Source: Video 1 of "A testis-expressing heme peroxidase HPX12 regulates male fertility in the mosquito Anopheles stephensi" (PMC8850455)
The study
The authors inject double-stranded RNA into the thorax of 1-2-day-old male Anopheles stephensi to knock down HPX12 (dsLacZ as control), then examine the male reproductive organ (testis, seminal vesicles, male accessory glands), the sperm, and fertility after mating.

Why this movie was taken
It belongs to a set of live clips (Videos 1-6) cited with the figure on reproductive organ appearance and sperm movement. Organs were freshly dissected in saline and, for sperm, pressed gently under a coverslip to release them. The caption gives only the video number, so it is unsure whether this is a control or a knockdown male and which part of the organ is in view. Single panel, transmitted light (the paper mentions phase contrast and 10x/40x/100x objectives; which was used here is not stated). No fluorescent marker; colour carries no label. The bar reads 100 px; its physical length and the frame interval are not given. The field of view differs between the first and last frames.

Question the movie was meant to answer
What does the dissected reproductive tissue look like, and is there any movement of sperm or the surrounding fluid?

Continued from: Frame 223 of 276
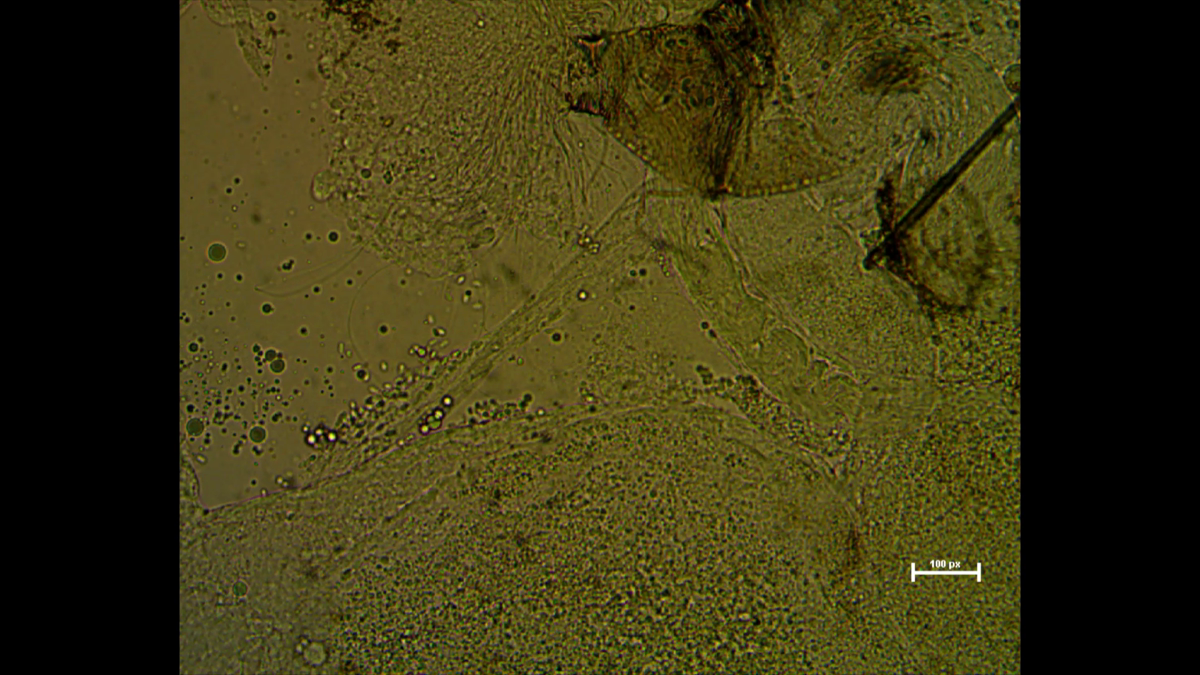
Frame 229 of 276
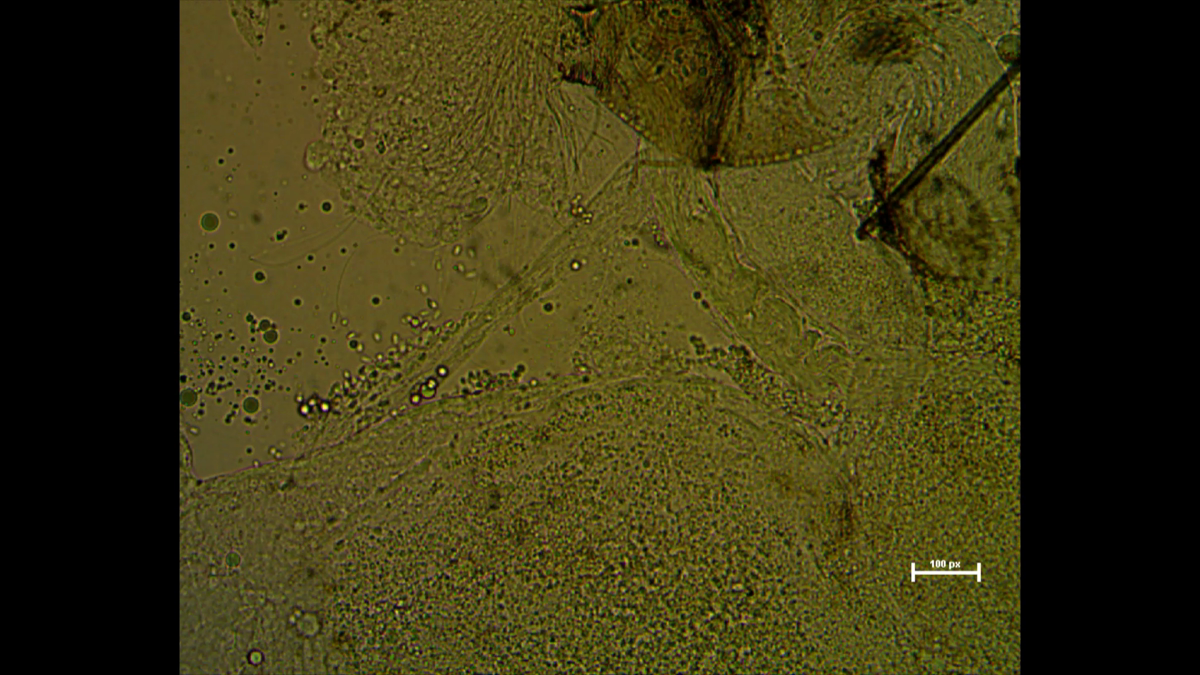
The organ itself does nothing measurable here; the whole preparation is carried across the field. Cuticle, bristle-like rod, granular lobes, fibrous strand and nearly all droplets move by almost the same amount in the same direction, in small steps. Muscle contraction would change the spacing between tissues, so movement of the stage or slide is the likely cause, and the droplet entering beside the large lobe was simply brought into view.

Against that shared shift, the droplet beside the walled tube no longer gains on its neighbours, so its own drift is now below detection. Both probable sperm tails at the ragged mass keep their loop and arc, again suggesting passive, anchored filaments, although small, fast beats could be missed. In the bright-centred cluster between strand and lobe, a large pale globe and the smaller droplet beside it remain separate bodies, so no droplets have visibly fused. The tube shows no constriction, and no sperm swims free.

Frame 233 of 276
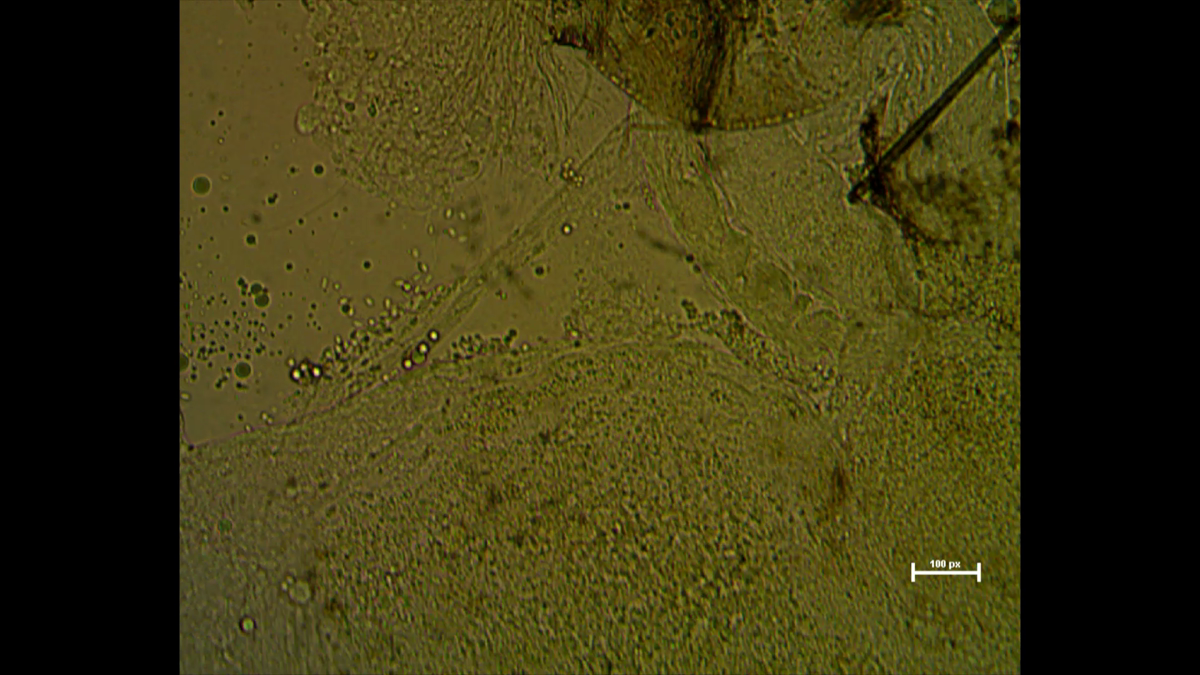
The organ shows no activity of its own here; the whole preparation is displaced almost rigidly, mostly in one abrupt jump at the end. Cuticle, rod, lobes, strand and droplets keep their spacing, including the droplets in the pocket beside the walled tube, so neither local muscle contraction nor a current explains the move. Stage or slide movement is the likely cause.

The two probable sperm tails fade almost out of view, probably through motion blur and slight refocusing, since granules in the large lobe smear as well. Their fading is therefore not evidence of detachment or beating. The dark streaks near the tube and strand stay fixed in the field while the tissue moves, so they are probably dirt in the optics, not sperm bundles.

In the bright-centred cluster, the small droplet beside the large pale globe can no longer be made out. It may have joined the globe, slipped over or under it, or left focus; the blur does not let these be told apart. The tube shows no constriction, and the lobes release nothing visible.

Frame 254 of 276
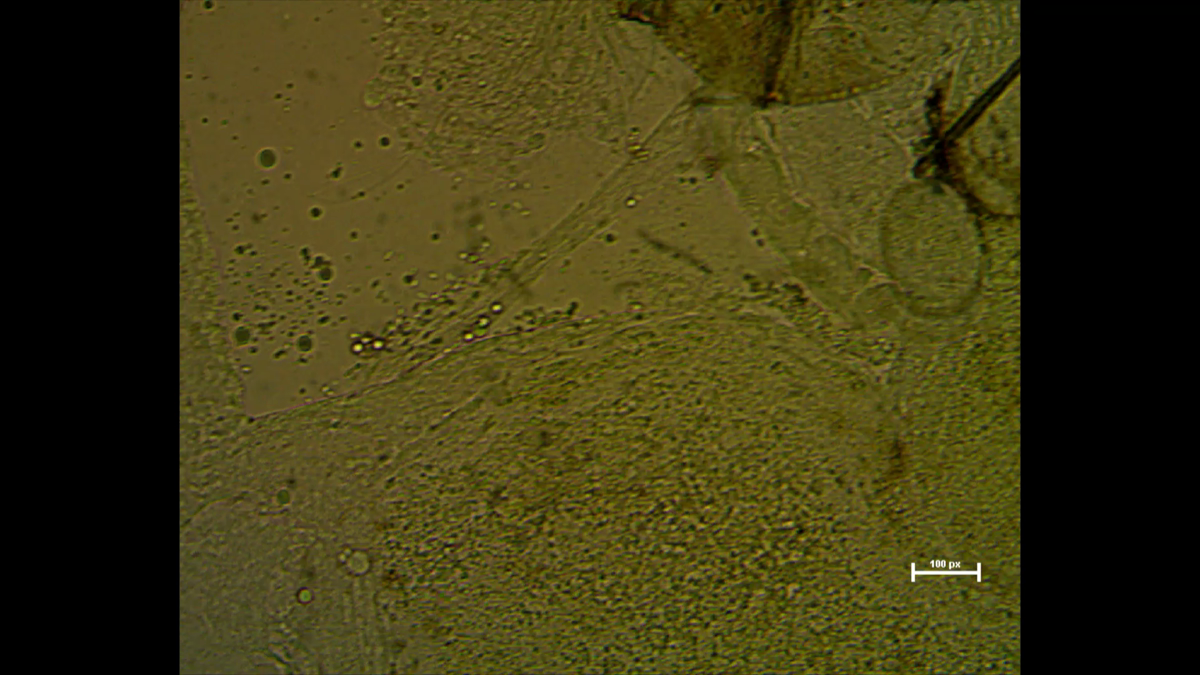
The organ shows no activity of its own; the whole preparation moves on, pauses, then turns sideways across the field. Cuticle, strand, lobes and droplets keep their spacing, including the droplets beside the walled tube, so stage or slide movement explains the displacement better than contraction or a current.

A thin-walled oval seems to emerge between the bristle-like rod and the tube, but it is not a filling sac. Its outline stays fixed in the field while the granular lobe and the rod's dark base move away from it, and the same oval lies at the same place in other clips of this study, so it is a mark in the optics. The granules inside it belong to tissue passing behind.

During the pause the two probable sperm tails can be followed faintly, the first as a narrow open loop from the ragged mass and the second as an arc beneath it. Neither shows a travelling bend, which again fits passive, anchored filaments, though small, fast beats could be missed. Motion blur hides them at the end. No sperm swims free, and the lobes release nothing visible.

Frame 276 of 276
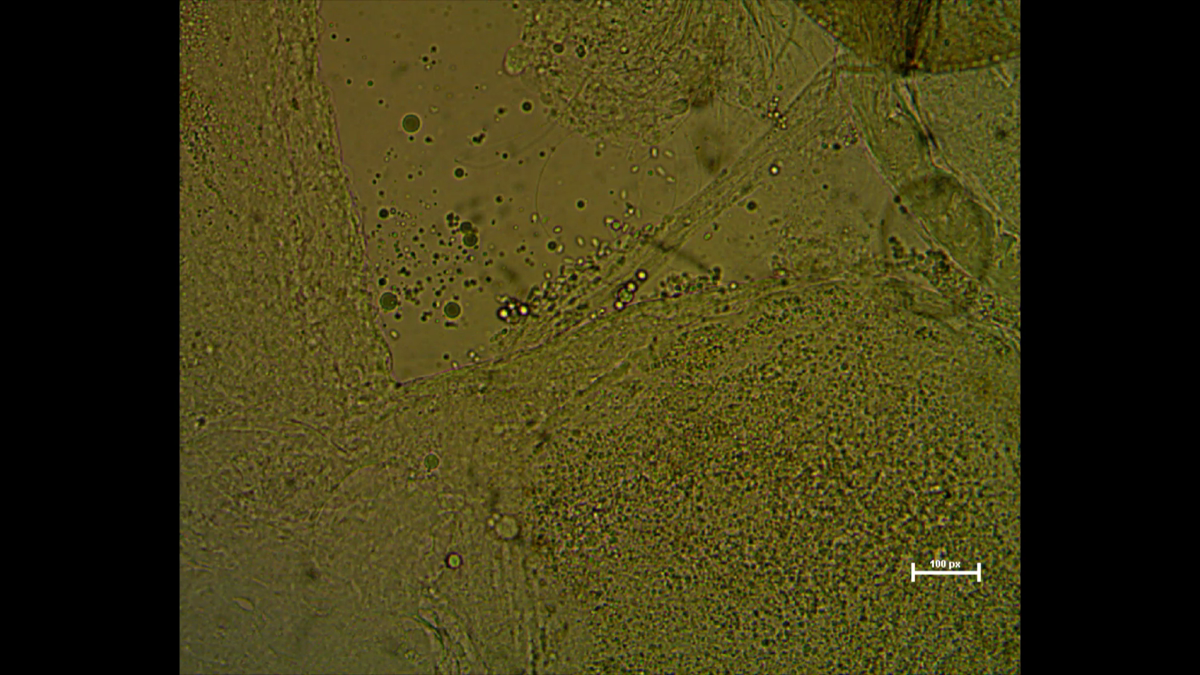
The organ shows no activity of its own, and the whole preparation slides in steps before coming to rest. Cuticle, strand, lobes and droplets, including the one beside the walled tube, keep their spacing, which fits stage or slide movement rather than contraction or a current. The tube and droplets pass across the fixed oval mark without being deformed by it, and the move brings another tissue margin into view across the open saline.

With sharper focus, the probable sperm tails are faintly visible again, the first as a narrow open loop from the ragged mass and the second arched beneath it. Neither shows a travelling bend during the final rest, so they still look passive and anchored, though fast, small beats could be missed. Overall, the clip shows slow drift of droplets and fine filaments and slow creep of the pressed tissue, but no convincing sperm swimming or duct pumping. Without knowing the treatment, I cannot link that stillness to HPX12.

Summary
The male mosquito's organ makes sperm in testes, stores them in seminal vesicles, adds accessory-gland secretion and moves the mixture by muscle contraction. Here two granular lobes, probably accessory glands, flank a walled tube, probably ejaculatory duct but possibly hindgut, near a ragged fibrous mass that may be opened testis. Two long filaments, probably sperm tails, leave this mass from frame 1. The first, a wide loop, closes into a hairpin by about frame 50 while its folded end advances into the saline, then reopens into a narrow loop between frames 111 and 182. The second bows outward, fast at first and nearly still after about frame 85. Droplets meanwhile drift along different local paths, and a dark one passes steadily to the cuticle by frame 182. A third thread becomes visible in the pocket between strand, tube and lobe from about frame 161 and sweeps slowly across it by frame 217, together with a droplet beside the tube. The tube, lobe and fibrils creep a little, always one way. From about frame 209 the whole preparation shifts, bringing another tissue margin into view by frame 276. The tube shows no travelling constriction and the lobes release nothing visible.

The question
The movie answers partly. Frames 1, 73 and 182 show the tissue's appearance: granular lobes with smooth boundaries, a folded tube, a fibrous strand and a ragged, fibril-rich mass. The surrounding fluid does move, slowly and unevenly, as droplet positions show between frames 1, 73 and 182; displacement after about frame 209 is mostly the preparation sliding. The probable sperm tails do move, but as slow changes of shape without a travelling or repeated bend, and none swims free. Small or very fast beats could be missed, and the filaments' identity is unproven. Because treatment and frame interval are unknown, the movie cannot show whether HPX12 loss affects motility.

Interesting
First, the filaments change shape slowly and one way, then settle. They could be immotile sperm still held in tissue and unfolding in weak flow, perhaps because saline does not activate them; sperm are usually quiescent until a signal activates them (PMC9934393). Other clips of this study show dense skeins of similar filaments, which supports their being sperm. I am moderately confident that those at the mass are passive, less so for the thread in the pocket. A DNA stain with tubulin labelling would identify them, and high-speed imaging with and without accessory-gland extract would test activation.

Second, small oval bodies near the strand jostle individually and still lie there in frame 276. They could be yeast, since Wickerhamomyces anomalus has been found in the gonads of Anopheles stephensi (PMC4006841), other microbes, or cell fragments. My confidence is low; a chitin or DNA stain, culture and sequencing would decide.

Third, the walled tube creeps toward the strand and the fibrils of the ragged mass slide toward the cuticle at a slow, nearly steady rate up to about frame 182, while the rod hardly moves. This is probably pressed tissue settling, which would also squeeze fluid through the gaps and carry the droplets; slow muscle shortening is possible. My confidence is moderate. Repeating the preparation after fixation, or without coverslip pressure, would separate the two.

